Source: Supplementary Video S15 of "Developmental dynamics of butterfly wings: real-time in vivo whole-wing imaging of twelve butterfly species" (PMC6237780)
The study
The authors film whole wings developing inside living butterfly pupae of twelve species (nine nymphalids, two lycaenids, one pierid), from soon after pupation to eclosion, to compare tissue changes and colour pattern development across species.

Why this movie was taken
It covers one of the two lycaenids, Lycaena phlaeas (collected in Osaka, Japan; no genetic modification). Within 30 min of pupation the right pupal forewing was lifted with forceps, exposing the ventral forewing and the dorsal hindwing, and both were covered with transparent plastic wrap. A lifted wing may die; a wing that stays alive is taken to develop normally. Single view, ordinary colour photography with a digital SLR camera; no stain or reporter, so colours are those of the animal. Images were taken every 1 min, starting within 1 h of pupation, and compiled as a time-lapse; the interval between images kept in this file is not stated. No clock or scale bar in the frames shown.

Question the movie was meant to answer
How does the tissue of the forewing and hindwing change during pupal life, and when and where does colour appear on each exposed surface?

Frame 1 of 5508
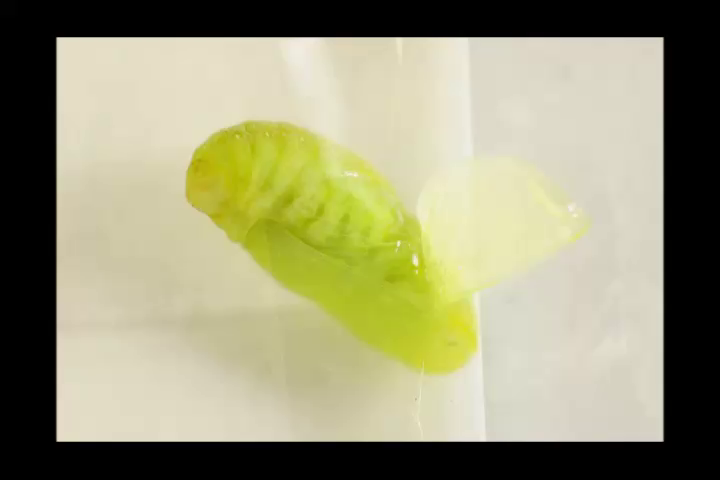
A newly formed Lycaena phlaeas pupa has just shed its larval skin, and its wings are still living sacs, each with two epithelial sheets, one per wing surface, enclosing haemolymph and tracheae. In other butterflies, these epithelial cells first settle their spacing and wing outline, then scale precursors divide into scale and socket cells. Each scale cell grows a flattened cuticular extension, and pigments enter it only late in pupal life, under ecdysteroid timing and position-specific gene expression. Normally the forewing covers the hindwing and pupal cuticle hardens over it; here, lifting the right forewing exposes its ventral face and the dorsal hindwing, so both can be followed until colour appears, provided the lifted tissue survives.

At this point neither wing shows adult pattern. The forewing extends from the thorax as a pale, translucent blade, consistent with thin epithelium lacking pigmented scales. The exposed hindwing should lie over the flank between the segmented abdomen and the smooth ventral cases, but it is so transparent that the body segments show through and its veins cannot yet be picked out. The body is soft-looking and green, probably from haemolymph and fat body seen through cuticle that has not yet tanned. Whether the forewing retains circulation and air supply through its hinge cannot be judged from one frame.

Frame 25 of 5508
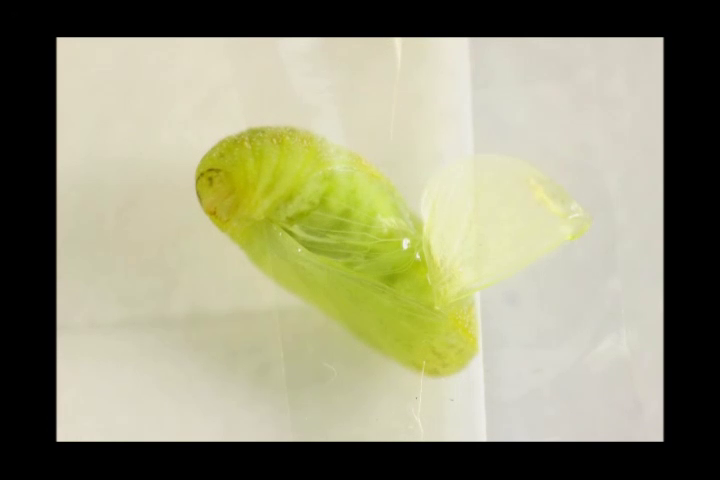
The pupa is settling into its post-moult shape and starting to tan its cuticle. The abdomen has shortened and rounded, its folds smoothing, probably through muscle contraction. Dark arcs sharpen at its tip, speckles spread along its back, and the head end becomes spotted. This is consistent with laccase-driven quinone tanning and local melanin in body cuticle; neither wing darkens.

Fine pale lines now branch from the hinge across the flank over the abdomen, marking out the hindwing, and fainter ones run from the lifted forewing's base. They are probably tracheae: in Junonia the vein-associated tracheae are already in place at pupation (PMC3931798), so here they are more likely becoming visible, as gas replaces fluid or the tissue flattens and clears, than newly growing. The first frame's softness exaggerates the contrast. Visible tracheae do not prove the forewing is alive. The smooth surface below the hindwing is the ventral appendage cases and perhaps the other forewing.

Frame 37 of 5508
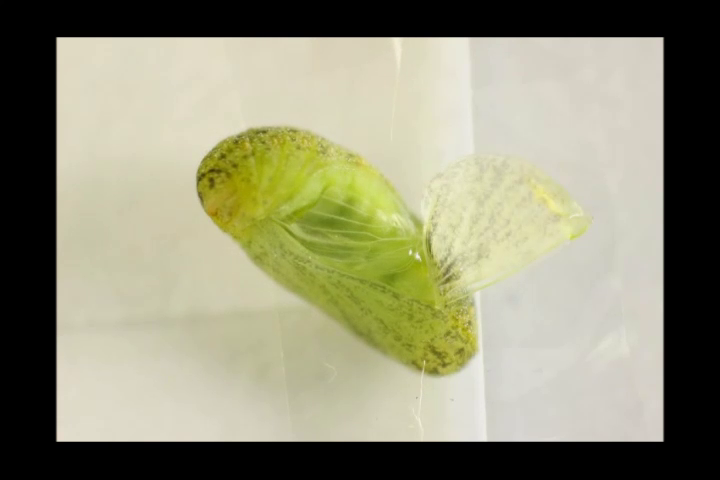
The pupa is now laying down its camouflage pigment, and it does so only on cuticle that would normally face outward. Dark flecks deepen over the abdomen's back and tip, the head end and the ventral appendage cases, and they now spread across the lifted forewing too, in rough rows and densest near its base. The hindwing and the flank beneath it, normally hidden under the forewing, stay unspotted, so epidermal cells probably provisioned each region's cuticle differently before the moult. Phenoloxidases such as laccase would then oxidise catechols into local melanin.

The forewing's flecks are probably in its outer, dorsal pupal cuticle, seen through the transparent wing; they are not the adult pattern, since scales form later. Because these enzymes can act in cuticle already secreted, darkening does not show the wing is alive. The flecks' abrupt start may partly reflect video compression, but they continue to darken afterward. The hindwing's branching lines sharpen, which fits gas-filled tracheae without proving it.

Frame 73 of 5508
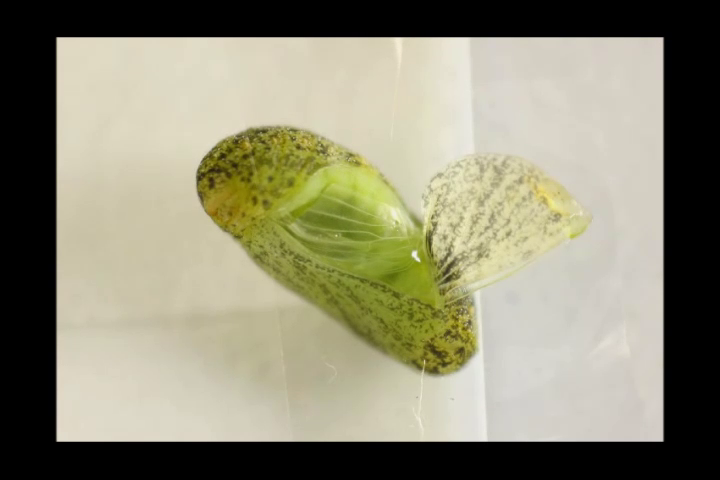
The pupa is developing a melanin pattern that was already laid out. The flecks on the abdomen, head end, appendage cases and lifted forewing darken steadily, mostly where they were first faintly visible, as expected if enzyme or catechol substrate was deposited patchily in the cuticle and is now being oxidised. Rounded spots also emerge in rows along the abdomen's side, while cuticle between the flecks turns duller, probably from milder, general tanning.

The pigment stops sharply at the pale flank bordering the hindwing, and the hindwing itself stays clear. Both now lie uncovered, so exposure alone does not trigger darkening, which strengthens the case for regional provisioning of the cuticle.

The forewing's flecks darken alongside the body's, but that could still be residual cuticle chemistry. A yellow patch near its outer edge turns amber, possibly haemolymph pooled or leaked there and oxidising, which would suggest handling damage. The hindwing's branching lines keep their layout, and neither wing shows adult colour.

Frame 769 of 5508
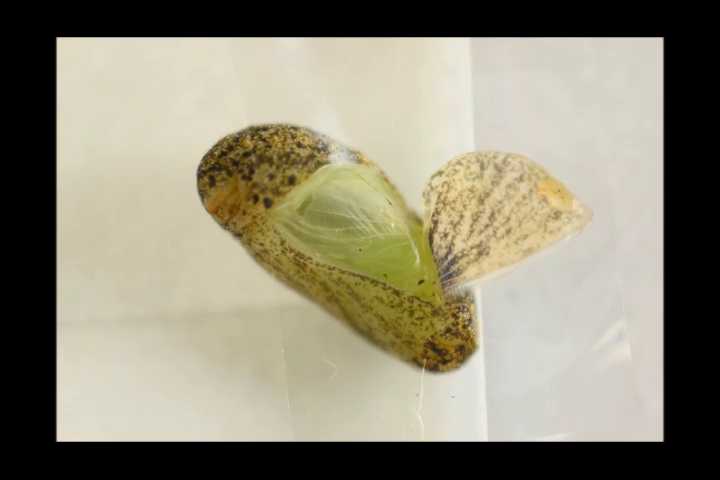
The hindwing has started to contract in pulses. From about frame 420 its tracheae and blade jump together and then return, by up to about two pixels, or 1-2% of the blade's length, while the abdomen, head end and lifted forewing stay still, so this is wing movement and not the whole pupa shifting. In Zizeeria and Junonia, developing pupal wings contract slowly in the same way over the first days, and in Junonia this accompanies growth in wing area (PMC8320941, PMC3931798). Fine bright streaks also appear across the blade from about frame 280, oblique to the main tracheae, and they lengthen and brighten during some pulses. They are therefore probably tension creases, although bundles of tracheoles could contribute.

The hindwing blade loses its green and turns milky, as expected of epithelium becoming thicker and more ordered, while its base stays green. By about frame 570 a darker, clearer strip shows along its far margin beside the abdomen, perhaps the epithelium beginning to draw away from its old edge.

The body cuticle goes from green to brown, fastest at first, as general tanning catches up with the flecks. The forewing loses its green too, but its flecks also lose about a fifth of their contrast after peaking early, while those on the abdomen do not. Tissue clouding in front of the cuticle would do this, so the forewing is probably alive; in another pupa of this species, whose lifted forewing never coloured (Video S16), the flecks faded less than half as much. Partial drying remains possible. A few fixed dark specks near the hinge may be melanised wounds. Neither wing shows adult colour.

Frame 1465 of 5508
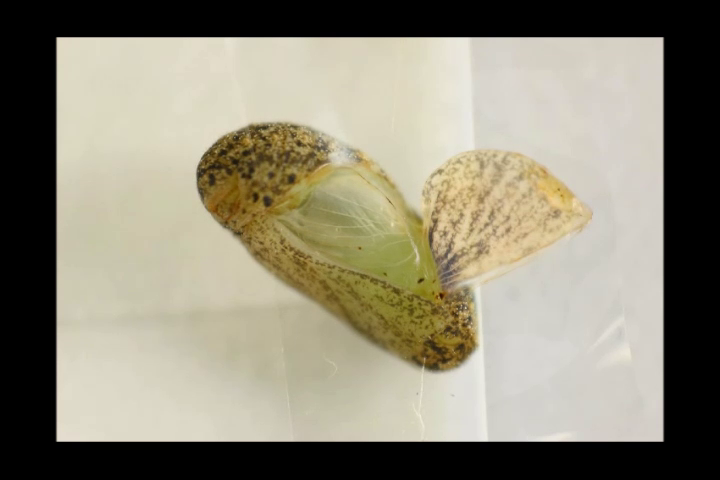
The hindwing is pulsing hardest and then starts to redraw its edge. Strong contractions recur until about frame 1060, carrying the tracheae two to three pixels, about 2% of the blade's length, before they relax back; later ones are rarer and weaker. The body and the forewing do not move with them.

The clear strip along the far margin, already present, widens as the milky tissue behind it draws back. From about frame 1350 a second, thin pale edge peels off the outer limit of this strip and moves inward, crossing about 4% of the blade's length by the end. Two edges moving at different times fit the dorsal and ventral epithelia withdrawing separately from the pupal margin: in the lycaenid Zizeeria each sheet shrinks on its own schedule before the two meet (PMC8320941). Cell death in the periphery, known from other Lepidoptera, could also contribute, but neither cells nor layers are resolved here.

The blade shifts further from green to grey while its long tracheal lines persist. The flank cuticle around the wing takes on an amber rim, so this normally covered region can tan at its edges.

The forewing's flecks keep nearly the same contrast and hide any similar reshaping, so its state cannot be read from this interval. Its amber patch shrinks and small brown points appear beside it, and a reddish-brown spot forms at the hinge; both are probably haemolymph or damaged cells melanising after handling. Neither wing shows adult colour.

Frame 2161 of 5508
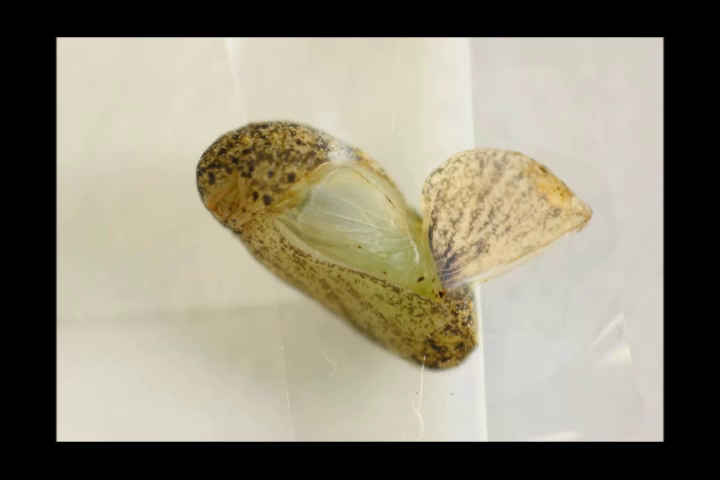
The hindwing is completing its outline. At first two pale edges lie one inside the other along the far margin; they close up and by about frame 1800 form a single, continuous bright rim. The tracheal lines then shift together by about 3% of the blade's length toward the ventral cases between about frames 1750 and 1950, and lie straighter afterwards, while the body stays still. This matches Zizeeria, where the dorsal and ventral epithelia shrink separately, meet to form a whitish edge, and stretch the loosened tracheae again as the joined sheet expands (PMC8320941). Weak contraction pulses continue to about frame 1890 and none is obvious afterwards.

Once the edge is set, the blade turns from translucent grey-green to a faintly bluish white, and a silvery sheen reaches toward the still-green base. The fine streaks fade while the thicker trunks remain visible. In other butterflies, growing scales make the wing grey-white well before pigment enters (PMC3931798), which is probably what happens here, though fluid or a gap under loosened pupal cuticle could scatter light similarly.

The forewing keeps its flecks and shape. Its tip browns, and dark points deepen along the edge beside the amber patch, probably local melanisation at damaged margin; the rest of the wing gives no clear sign either way. The room light has brightened at regular intervals of about 715 frames; if that is daily, one frame is about 2 minutes. Neither wing shows adult pigment.

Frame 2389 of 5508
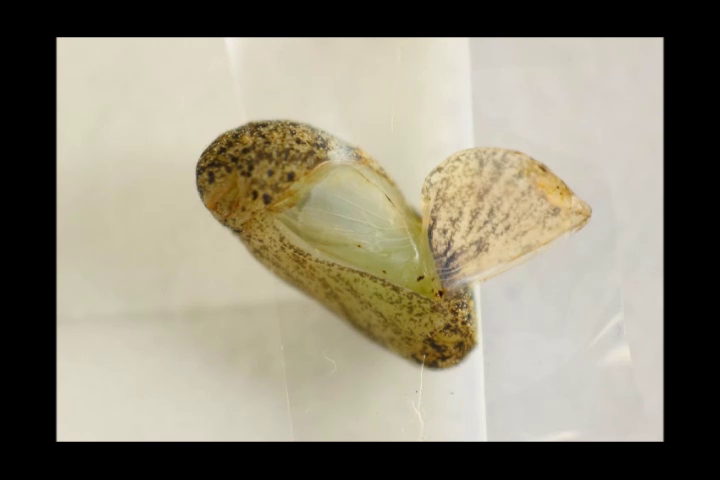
The hindwing is in a slow phase with little visible change. Its blade stays pale and slightly milky, perhaps marginally more even by the end, but that difference is close to the frame-to-frame variation in brightness. The curved edge, the clear strip outside it and the main tracheal lines all hold their places, and the contraction pulses have stopped, so the wing outline set earlier looks stable, and this interval gives no sign that the tissue is collapsing.

A quiet surface need not mean idle cells. In other butterflies, scale cells spend much of mid-pupal life elongating and building ridged cuticle around actin bundles before they take up pigment, and such work would be nearly invisible at this magnification. That is probably what is happening here, although a temporary slowdown would look the same.

The forewing keeps its tan colour, flecks and amber patch, so it adds no evidence for or against living tissue. Neither wing shows adult pigment.

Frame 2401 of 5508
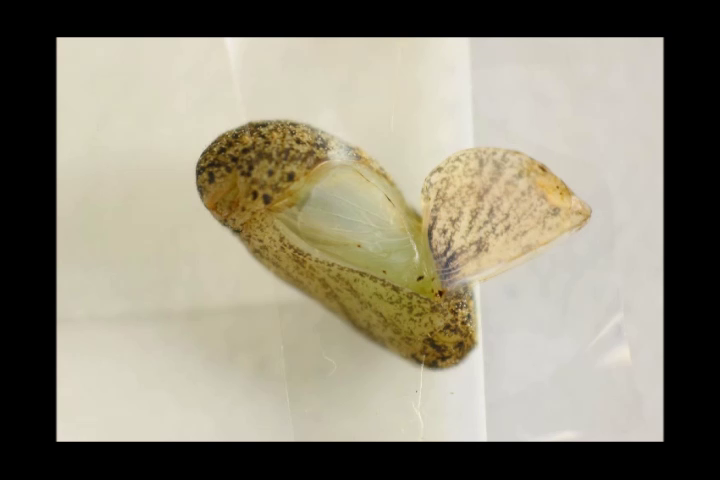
Neither wing visibly changed over this short interval. The hindwing keeps its milky blade, curved edge and branching tracheal lines, and the slight overall difference in tone also affects the background, so it reflects exposure rather than scale growth or pigment.

That is expected if the scale cells are still building cuticle, since any progress across a dozen frames would be too small to see here. The body's flecks also hold their shape and darkness, suggesting that the early melanin reaction has finished, and the abdomen shows no shift in posture. The forewing is equally unchanged, so this stretch says nothing about whether it is developing; that still rests on the early fading of its flecks and on whether it later colours.

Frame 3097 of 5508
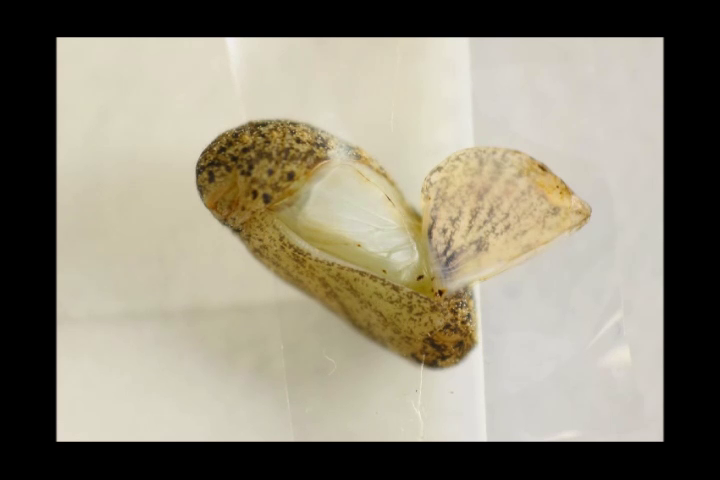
The hindwing has left its quiet phase and is whitening again, probably because its scales are adding cuticle that scatters light. The blade changes little at first, then from about frame 2700 turns from translucent grey-green to nearly opaque white, with the whiteness reaching the base last. The fine tracheal lines fade beneath it, while broader bright ridges and shadowed grooves appear near the base, probably veins and shallow folds in a thickening wing. In other butterflies, unpigmented scales with maturing, air-filled cuticle look white, but air entering beneath loosened pupal cuticle could also contribute. The outline holds, and continued change supports living tissue.

The forewing is clouding at the same time. Its flecks become paler and blurred over the same period, with a whitish haze near its base, while the flecks on the abdomen stay as sharp as before. If the forewing flecks lie in the far, dorsal cuticle, opaque tissue growing in front of them would veil them, as expected of a living wing on the same schedule as the hindwing; drying or separating layers remain possible.

The body loses some green, perhaps as internal tissues or haemolymph change, and at the very end the head end begins to redden where the eye lies. Neither wing shows adult pigment.

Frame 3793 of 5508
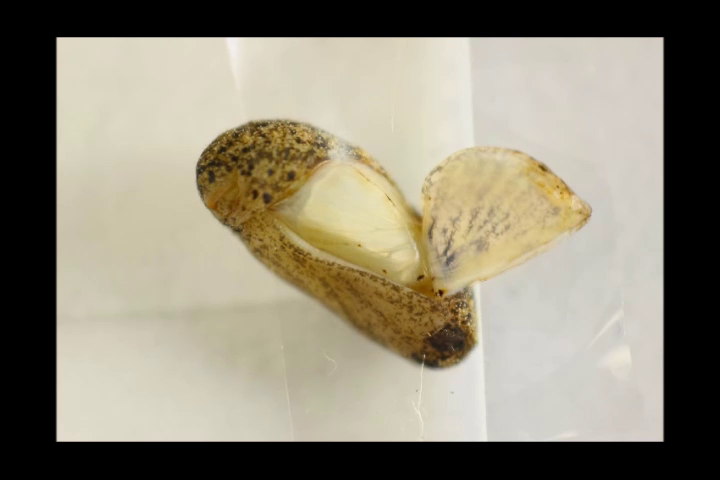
The developing adult is now pigmenting its compound eye, the first clear adult colour in this movie. Beneath the pupal cuticle at the head end, an orange-brown patch turns reddish, then steadily darkens to nearly black. In other Lepidoptera, eye pigment cells fill with ommochromes before the wing scales colour, so this probably marks the progression toward late pupal life and shows that the animal is alive.

Both wings shift from white or tan toward cream-yellow, most visibly late in the interval and by more than the background changes. Early yellow pigment or a precursor in the scales is possible, but maturing scale cuticle or altered haemolymph could look similar; no pattern element is visible. The hindwing's tracheal lines fade further under its denser surface.

The forewing's flecks are progressively veiled across the blade, surviving near its base and as a crisp rim along the outer and inner margins. A rim of uncovered pupal cuticle is what would remain if the forewing tissue, like the hindwing's, has drawn in to a smaller adult outline. Its clouding and yellowing alongside the hindwing make living tissue likely, though not certain. The appendage cases also brown, perhaps as adult cuticle darkens underneath.

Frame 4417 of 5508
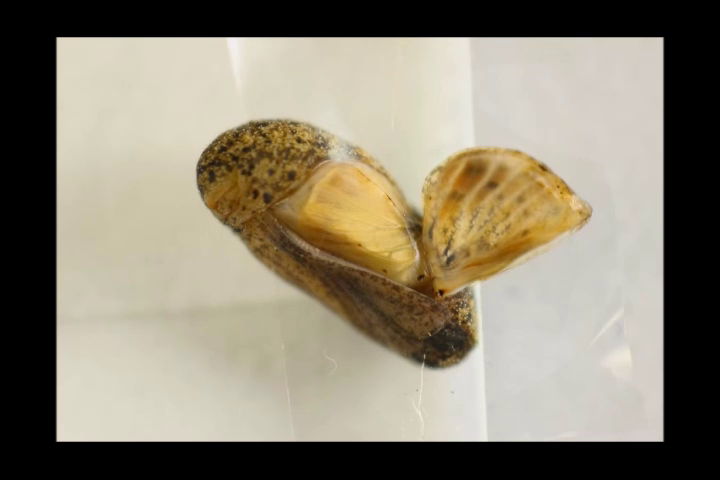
The scales are now filling with adult pigment, and the forewing pattern appears as orange first, then black. In the first half of this interval both wings are cream, the hindwing deepening steadily toward yellow. About midway faint orange appears along the forewing's leading edge, then between the veins nearest its inner rear corner, and quickly deepens and spreads. Late in the interval, from about frame 4300-4350, discrete dark spots form within or beside the orange while the veins stay pale. In other butterflies, red and yellow scales mature before melanic ones, each scale cell following a fate set earlier by its position between veins. The same timing probably applies here, though the pigments are not identified.

This patterned colouring shows that much of the lifted forewing survived. The fixed flecks near its base remain pupal cuticle.

The hindwing follows later, turning amber, with browner streaks toward the body and at its far end. It has no clear pattern yet, and the adult dorsal hindwing is mostly dark brown, so melanin probably still has to come. Dark streaks spreading under the ventral cases are probably adult appendages, or the covered left forewing, darkening too.

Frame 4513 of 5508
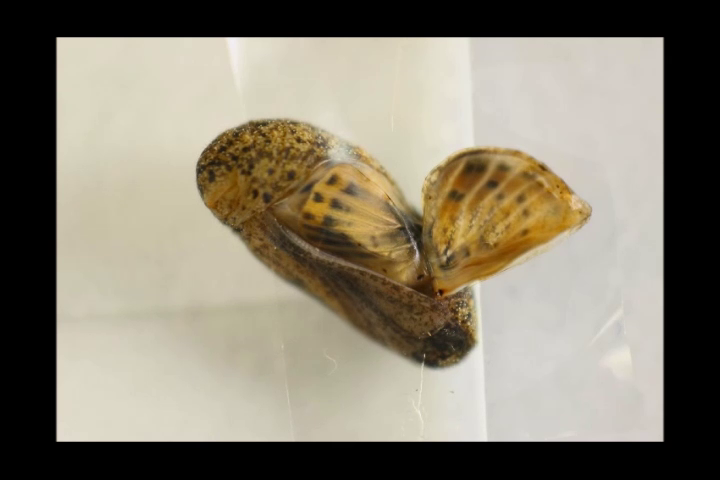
The hindwing scales have now started making melanin, so the pattern that was hidden under uniform amber is becoming visible. Faint smudges near the far end separate into spots between the veins. They then deepen to near black in place, mostly in the second half of the interval, while dark areas also build along the edge beside the ventral cases and toward the hinge. The spots darken without migrating, which fits a prepattern: in other butterflies, scale cells fated to be dark express melanin enzymes such as tyrosine hydroxylase and Dopa decarboxylase late, after paler pigments appear. Those enzymes are not identified here.

The adult dorsal hindwing is mainly dark brown with an orange submarginal band, so these spots may be its earliest melanising sites; ventral pigment showing through could contribute.

The forewing's orange strengthens and its spots sharpen in rows between pale veins. It began earlier, but the hindwing has now caught up, suggesting that the two surfaces melanise on separate local schedules.

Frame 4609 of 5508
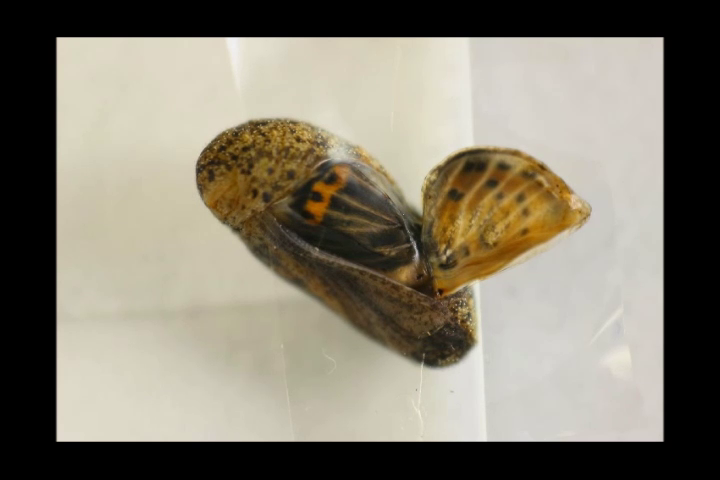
The hindwing scales are now making melanin across most of the blade, and the orange submarginal band emerges because its cells are excluded. The separate dark patches inside the band enlarge and merge through the spaces between veins, fastest in the first half of the interval, until most of the wing is nearly black. This supports my suggestion that those patches were the earliest melanising sites, while the spots at the band's outer edge stay distinct. The band's inner boundary sharpens in place and its yellow-orange deepens toward red-orange, consistent with scale cells whose fixed fates allow another pigment but not melanin. The pale zone just outside the wing's edge blackens too, probably marginal fringe scales.

The veins darken last, remaining as narrowing pale lines, and the extreme base is still pale. If precursors arrive through the veins, supply alone does not set the order; timing of enzyme activity in each scale cell probably does.

The forewing's spots sharpen slightly and a grey tone starts along its outer and inner margins, but its central orange ground stays orange, so the two surfaces follow different pattern programmes.

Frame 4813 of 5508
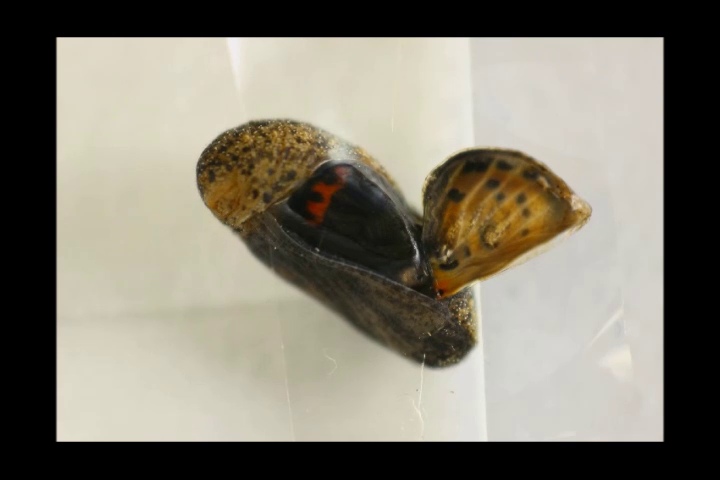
The hindwing scales are completing melanisation, with the veins and base filling in last. The pale vein lines narrow and vanish over the first half of the interval, then the last pale patch near the hinge shrinks and darkens, leaving a nearly uniform black blade around the submarginal band. The late veins therefore look like a delay in melanin production, not a permanently pale fate.

The band keeps its notched outline while shifting from orange to deep red, mostly in the first half, then dulls slightly. Its scales may be adding pigment or changing its redox state, as ommochromes can in other insects, but this pigment is unidentified. Darkening tissue underneath could also deepen the colour.

The forewing is still melanising, now at its margins. Its outer border and inner margin turn from greyish tan to dark grey throughout the interval, while the central orange, the black spots and the paler veins barely change and its base reddens. The spots therefore coloured first and the border follows as a separate, later field, either in ventral scales or in dorsal ones showing through. The ventral cases turn steadily greyish black, probably as adult appendages and the covered left forewing melanise beneath them.

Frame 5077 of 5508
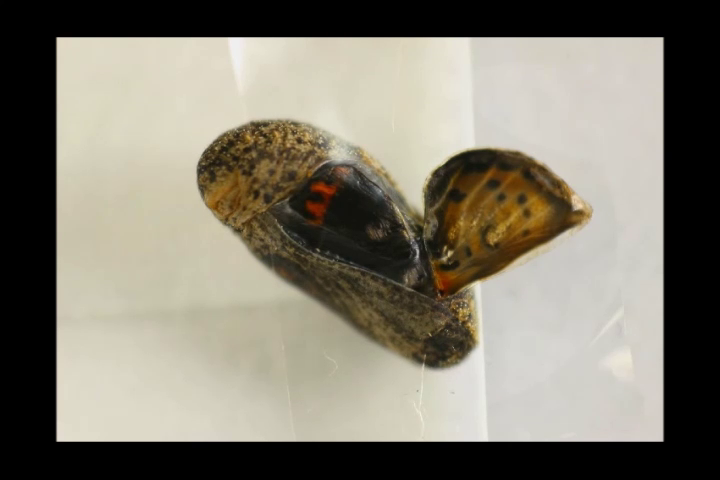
The adult looks finished in colour and is probably now separating from the pupal cuticle before eclosion. For most of the interval change is slow: the last pale area at the hindwing hinge darkens, the forewing base reddens, the forewing's outer border and inner margin finish going from grey to near black, and the abdomen greys, probably as adult body scales darken beneath.

Then the case lightens in a sequence. Between about frames 5050 and 5060 the ventral cases switch from greyish black to mottled tan, with their pupal flecks visible again. The abdomen begins to lighten at the same time and continues to the end, and last the hindwing gains fine creases and pale glints as its band starts to look brighter. Melanin would not vanish this fast. In other Lepidoptera, moulting fluid is resorbed shortly before eclosion and air fills the gap; air under the old cuticle would scatter light and mask the dark adult below. That is the likeliest explanation here, and a front passing from one part to the next fits it, though drying or a small movement of the adult could contribute.

The forewing, held apart from the body, has not yet lightened. No split in the pupal cuticle is visible yet.

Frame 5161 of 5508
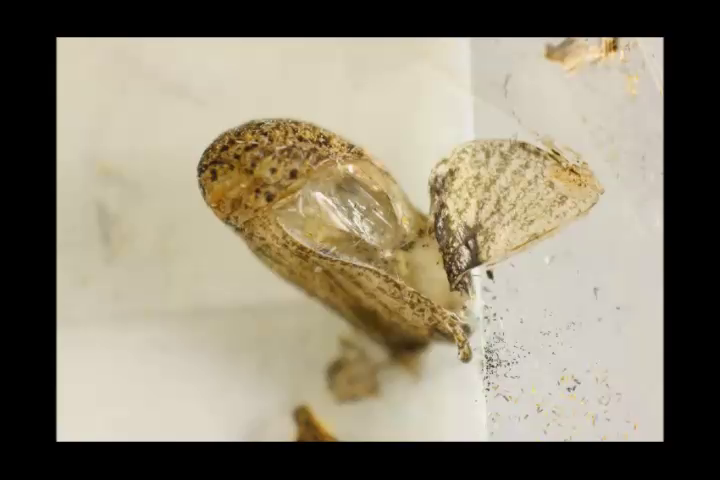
The adult has eclosed, leaving an empty pupal case. Before that, the lightening that began on the body reaches the wings: the hindwing turns from black to frosted grey, with a brighter red band and a pale patch near its centre, by about frame 5090, and then the lifted forewing follows between about frames 5110 and 5140, its outer border turning from near black to pale grey and its veins standing out white. Body, hindwing, then forewing is the order expected if air is spreading under the old cuticle and reaches the lifted wing last, through its hinge; drying could look similar.

The animal then holds still until, within one sampled step between frames 5151 and 5161, both wing patterns vanish together and the head end lies broken open. In other butterflies, eclosion hormone and related neuropeptides trigger abdominal contractions, while swallowed air helps split the cuticle. The emergence itself falls between the sampled moments.

The hindwing case is clear and unspotted, while the forewing case keeps its rows of flecks, confirming that these belonged to pupal cuticle and that pigmentation was regional. Orange and black left with the adult, as did the abdomen's greyness, so those were adult tissues beneath. The lifted forewing apparently withdrew from its case, though dark residue at its base and amber material at its tip remain. Loose dark and yellow flecks nearby are probably shed scales. Whether the wings expanded normally cannot be judged.

